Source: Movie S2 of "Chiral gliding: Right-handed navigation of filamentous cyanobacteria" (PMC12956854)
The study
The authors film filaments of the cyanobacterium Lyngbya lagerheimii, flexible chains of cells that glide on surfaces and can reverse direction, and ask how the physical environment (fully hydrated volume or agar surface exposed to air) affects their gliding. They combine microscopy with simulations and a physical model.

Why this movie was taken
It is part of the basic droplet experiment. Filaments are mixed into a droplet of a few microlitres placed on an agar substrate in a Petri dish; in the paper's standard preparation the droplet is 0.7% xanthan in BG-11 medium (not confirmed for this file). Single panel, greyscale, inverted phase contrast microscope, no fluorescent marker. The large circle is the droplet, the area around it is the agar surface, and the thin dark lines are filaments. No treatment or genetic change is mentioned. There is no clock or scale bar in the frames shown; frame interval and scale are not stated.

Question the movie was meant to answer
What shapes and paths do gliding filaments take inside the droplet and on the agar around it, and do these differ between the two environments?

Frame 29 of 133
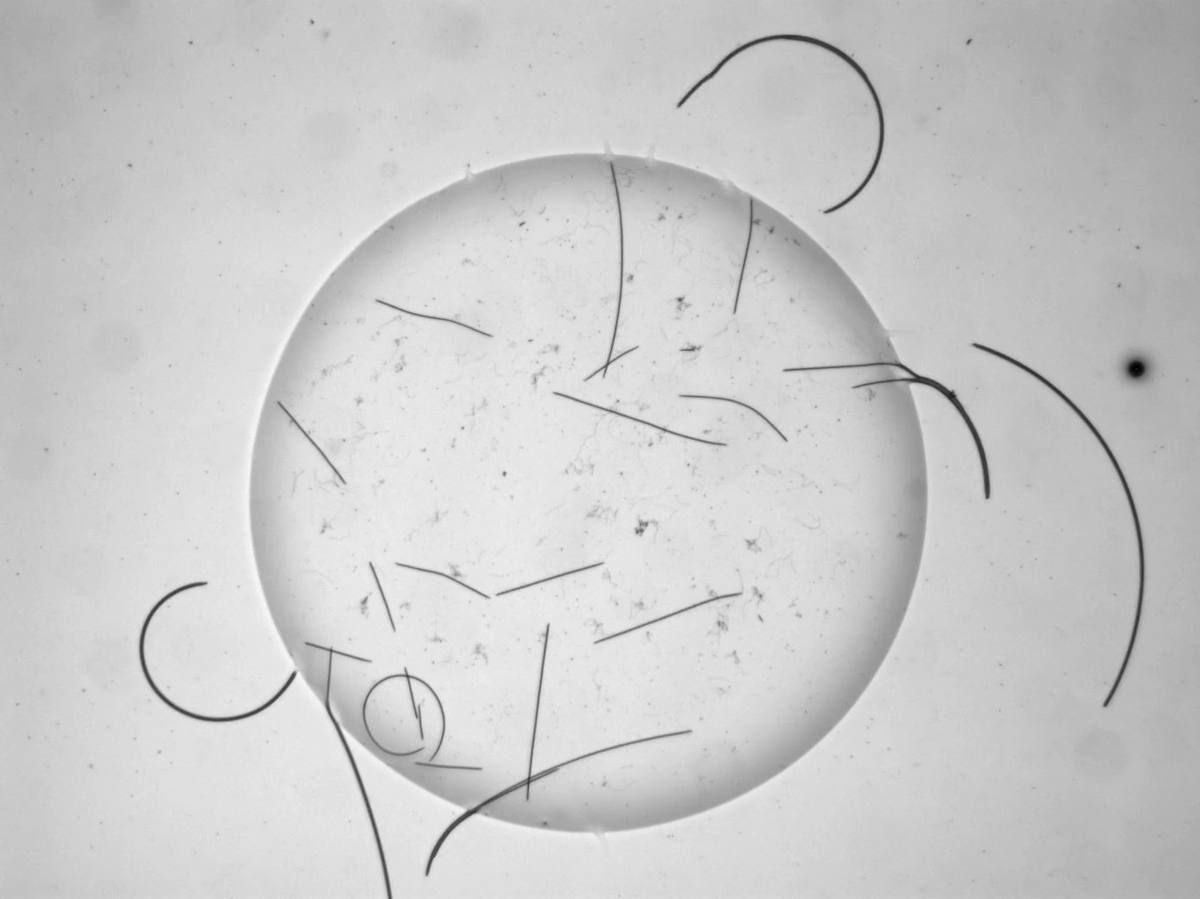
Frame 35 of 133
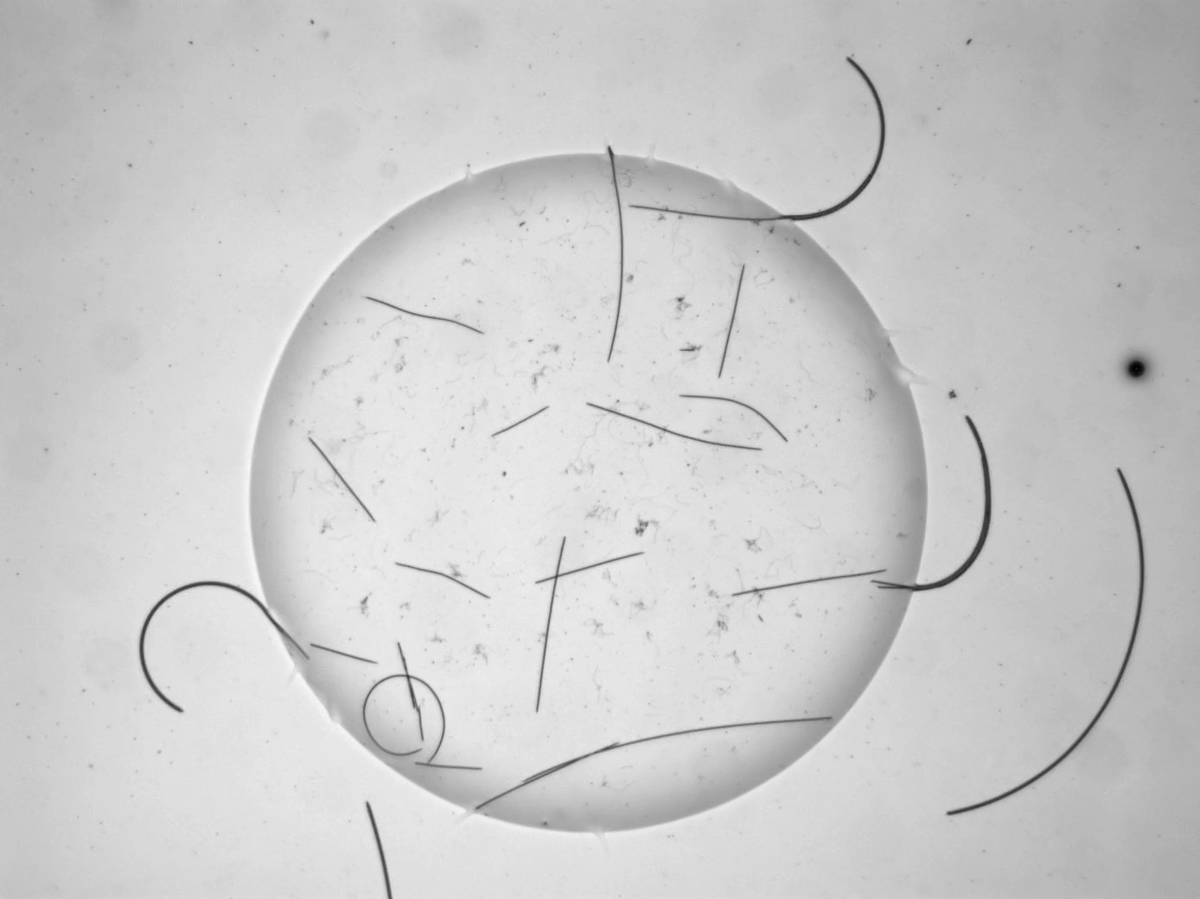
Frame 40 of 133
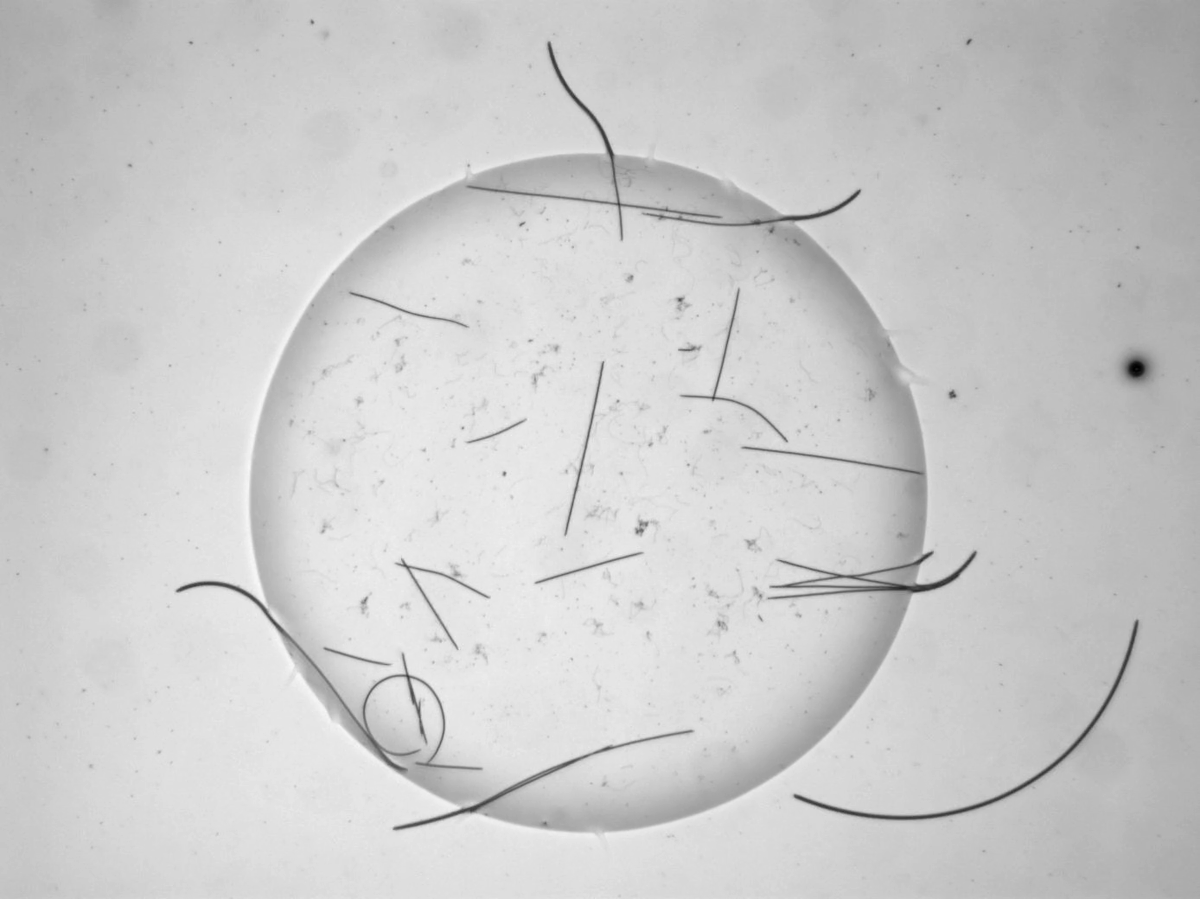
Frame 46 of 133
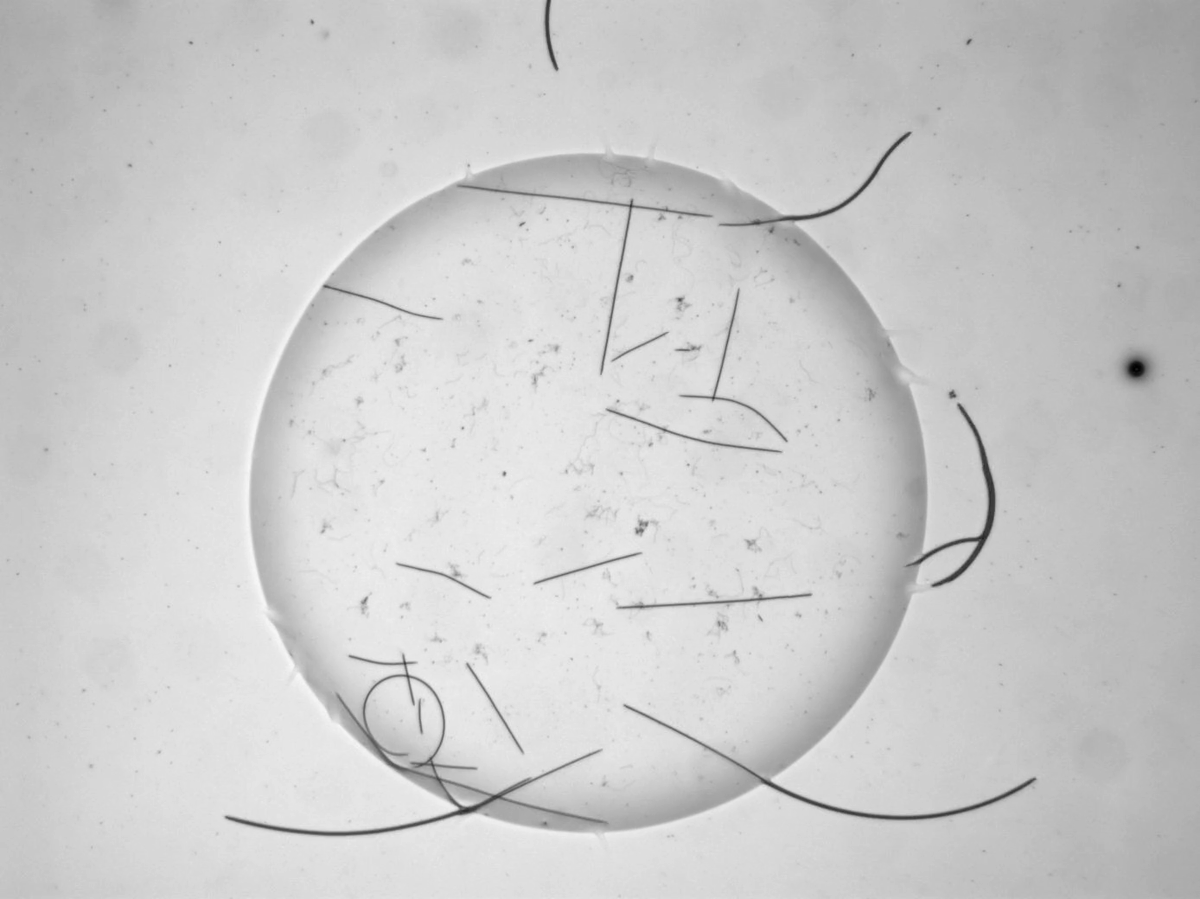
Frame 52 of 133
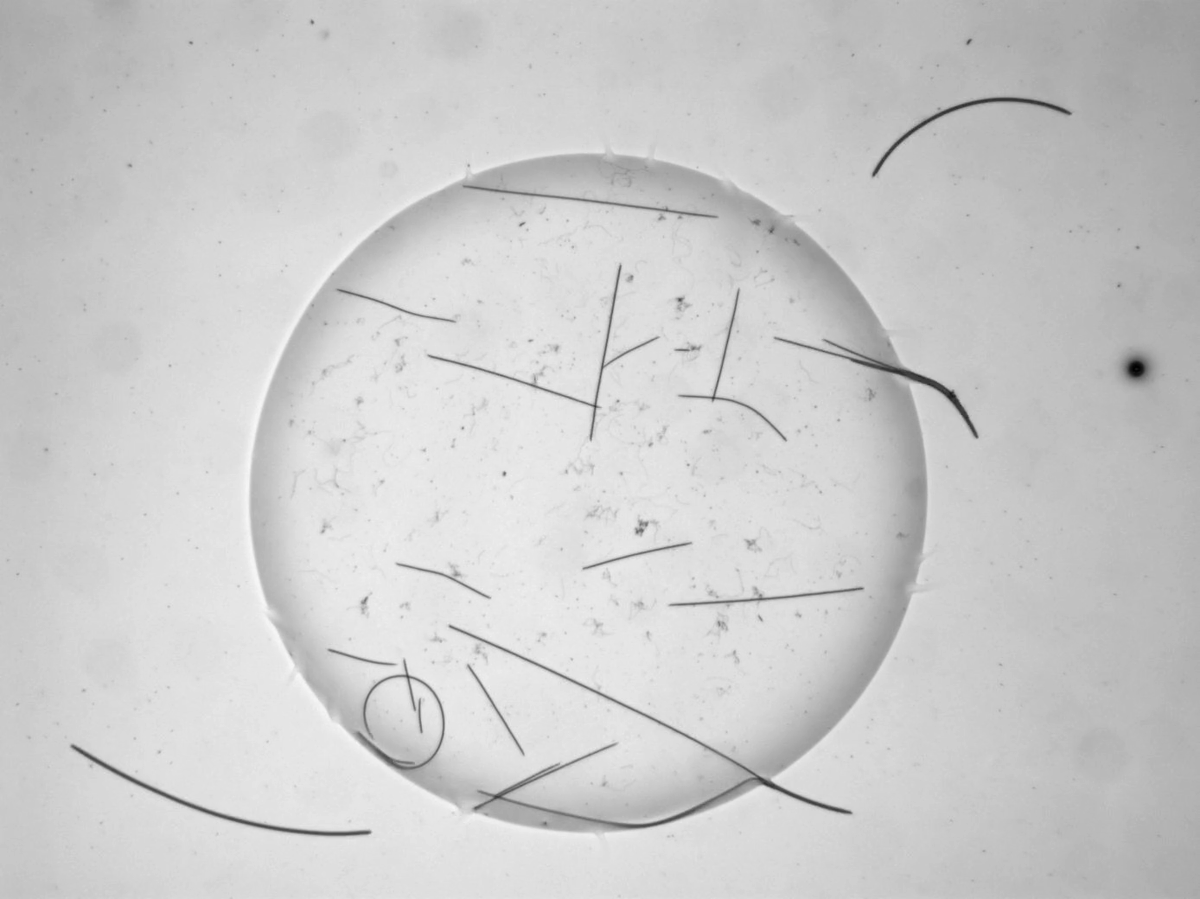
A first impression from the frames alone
A short filament oscillates on one fixed segment in open liquid, with no edge at either end. Seen: one short filament slides back and forth along the same short oblique line for about 100 frames. Its inner-left turning points fall near frames 38, 61 and 79, and its right-hand ones near 46–50, 72, 91 and 110. The shifts late in the movie look quicker (left near 117, right near 125, left near 129, right again at 133). Each stroke is only a few body lengths and stays far from the rim, although the right-hand end lies near a patch of debris. Inference: cells in a filament can switch direction together repeatedly without meeting the liquid margin. Possible causes are an internal reversal clock, debris blocking one end, or ends of a self-laid track acting as turning cues. Work already cited in the summary reports reversal at track ends in another filamentous cyanobacterium. The notes treat reversal mainly as an edge event plus scattered exceptions and do not describe this oscillator. Turning points come from sampled frames, so fast late cycles may be missed.

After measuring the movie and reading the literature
A short filament shuttles mid-droplet without touching the rim
One short cyanobacterial filament reversed direction fourteen times in the middle of a droplet without reaching its edge, and its trips became much shorter partway through; back-and-forth gliding of this kind is already known.

First, what could not be tested: nothing in a recorded movie lets one remove debris, slime or neighbours, so the cause of these turns is inferred. One test came out against an idea I had favoured: contact with other filaments did not predict turning (2 of 14 turns, chance 2.4).

A cyanobacterial filament has no fixed front; its cells can switch together and drive it the other way. Fitting a line to the short filament in frames 20-133 gives an unbroken track of one individual. While parked it scatters by about a pixel, and nearby debris is still. All 14 turning points were away from the rim, with neither tip closer than 2.5 body lengths. Two of the fourteen belong to a small wobble.

The segment is not fixed. Right-hand turns stay close together; left-hand turns scatter five times more and move inward. Up to frame 90 each stroke covered 2.7 body lengths with little variation; afterwards strokes averaged 0.8. They became shorter, not faster, and moving speed fell by about a fifth.

What turns it? A strict clock fits poorly: intervals vary by over 40%, and early strokes are steadier in distance than in time. Its own track ends cannot explain the late left turns, all four of which fall inside path already travelled. Debris lay within 20 px of the leading tip at 6 of 14 turns, more than circular shifts give, but turns are the extremes of the path, so this comparison favours anything lying beyond an extreme. At 7 of 14 turns the leading tip was clear of both filaments and detected debris. I favour ordinary reversal with some local bias.

It is not peculiar to this filament. Of three others tracked, one turned at the rim five times in five, one twice in three, one twice in five; that is too few for a length effect. The lone filament of Movie S1 turned five times in open water. S3 is the same recording, and S4 and S9 could not serve as tests.

The source paper mentions reversals in open water and occasional direction changes inside the droplet; its text, five figures and SI text show no measurement of them. Phormidium on agar shuttles with a period of minutes, Phormidium lacuna switches apparently at random, and Fluctiforma reverses at track ends, sometimes at a consistent earlier spot. The behaviour is known. Only the lasting shortening, seen in one filament, might be new; it needs many short filaments, with and without neighbours, in clean droplets.

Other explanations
1. Debris or another surface cue turns the right end (about 45% as contributor, under 10% as sole cause). Leading tip within 20 px of debris at 6 of 14 turns against 1.4 expected after circular shifts (no shift as extreme). That null is weak: turns are by definition the extremes of the path, and a clump lies just past the right extreme. Against: 8 of 14 turns had none within 20 px, including right turns 27 and 99 (32 and 28 px).
2. Own track ends as walls (about 15%). For: known in Fluctiforma, and the steady early distance. Against: 4 of 4 left turns from 96 on lie at least 1.4 body lengths inside path already travelled. S3's yellow is a running intensity minimum, so it shows past occupancy, not slime itself.
3. Fixed-period clock (about 10%). Against: CV 0.43 and two regimes. The first six intervals alone (CV 0.26) do not exclude a noisy clock.
4. Contact with other filaments. As a general trigger it FAILED: leading tip within 10 px of another filament at 2 of 14 turns, chance 2.4 (p 0.81). As cause of the regime change (about 20%): the right tip lay along a long filament around 90-94, just before strokes shortened; one event, with no second to test.
5. Flow, drift or mistaken identity (under 2%).
6. Light, drying or fatigue: cannot be tested. The roughly 20% fall in speed fits a general slowing but does not by itself give threefold shorter strokes.

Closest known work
Nearest, PMC4284469 (opened, passages; Phormidium sp. KS): filaments on agar 'continuously moved back and forth with a period of 5-10 min', with tip displacement and cycle duration plotted for short filaments. Same: a short filament shuttling along its axis. Differs: species, agar surface, and speed there peaks just after reversal; here it is highest mid-stroke (9, 11, 21, 18, 8 px/frame, pauses included).
PMC12286601 (opened, passages; Fluctiforma): reversals at track ends under agar, sometimes earlier 'at a consistent location'; on glass one per 410 s on average. Differs: here late turns moved inside travelled path.
PMC8794177 (opened, passages; Phormidium lacuna): polarity on agar 'switched frequently in an apparently random manner'.
PMC3138769 (opened, passages): model with fixed reversal periods, modulated by light.
PMC11578882 and PMC4561352 (opened at keyword passages): nothing found on individual reversals. PMC11178357: not opened, abstract opening only.
Left as new: only the abrupt, lasting shortening of strokes in 1 filament, cause unknown.

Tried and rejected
Mistaken identity, drift and flow. A strict clock. Own-track ends for the late turns. Contact with filaments as a general trigger. Debris as sole cause. A droplet-wide rhythm: the regular 175 px filament turns at the rim every time. S4 as control: filaments hardly moved while wet. Several tip-to-filament distances of 5 px in a check came from the filament's own edge; a check uses a wider mask and replaces them. Literature searches on contact reversal found nothing closer.

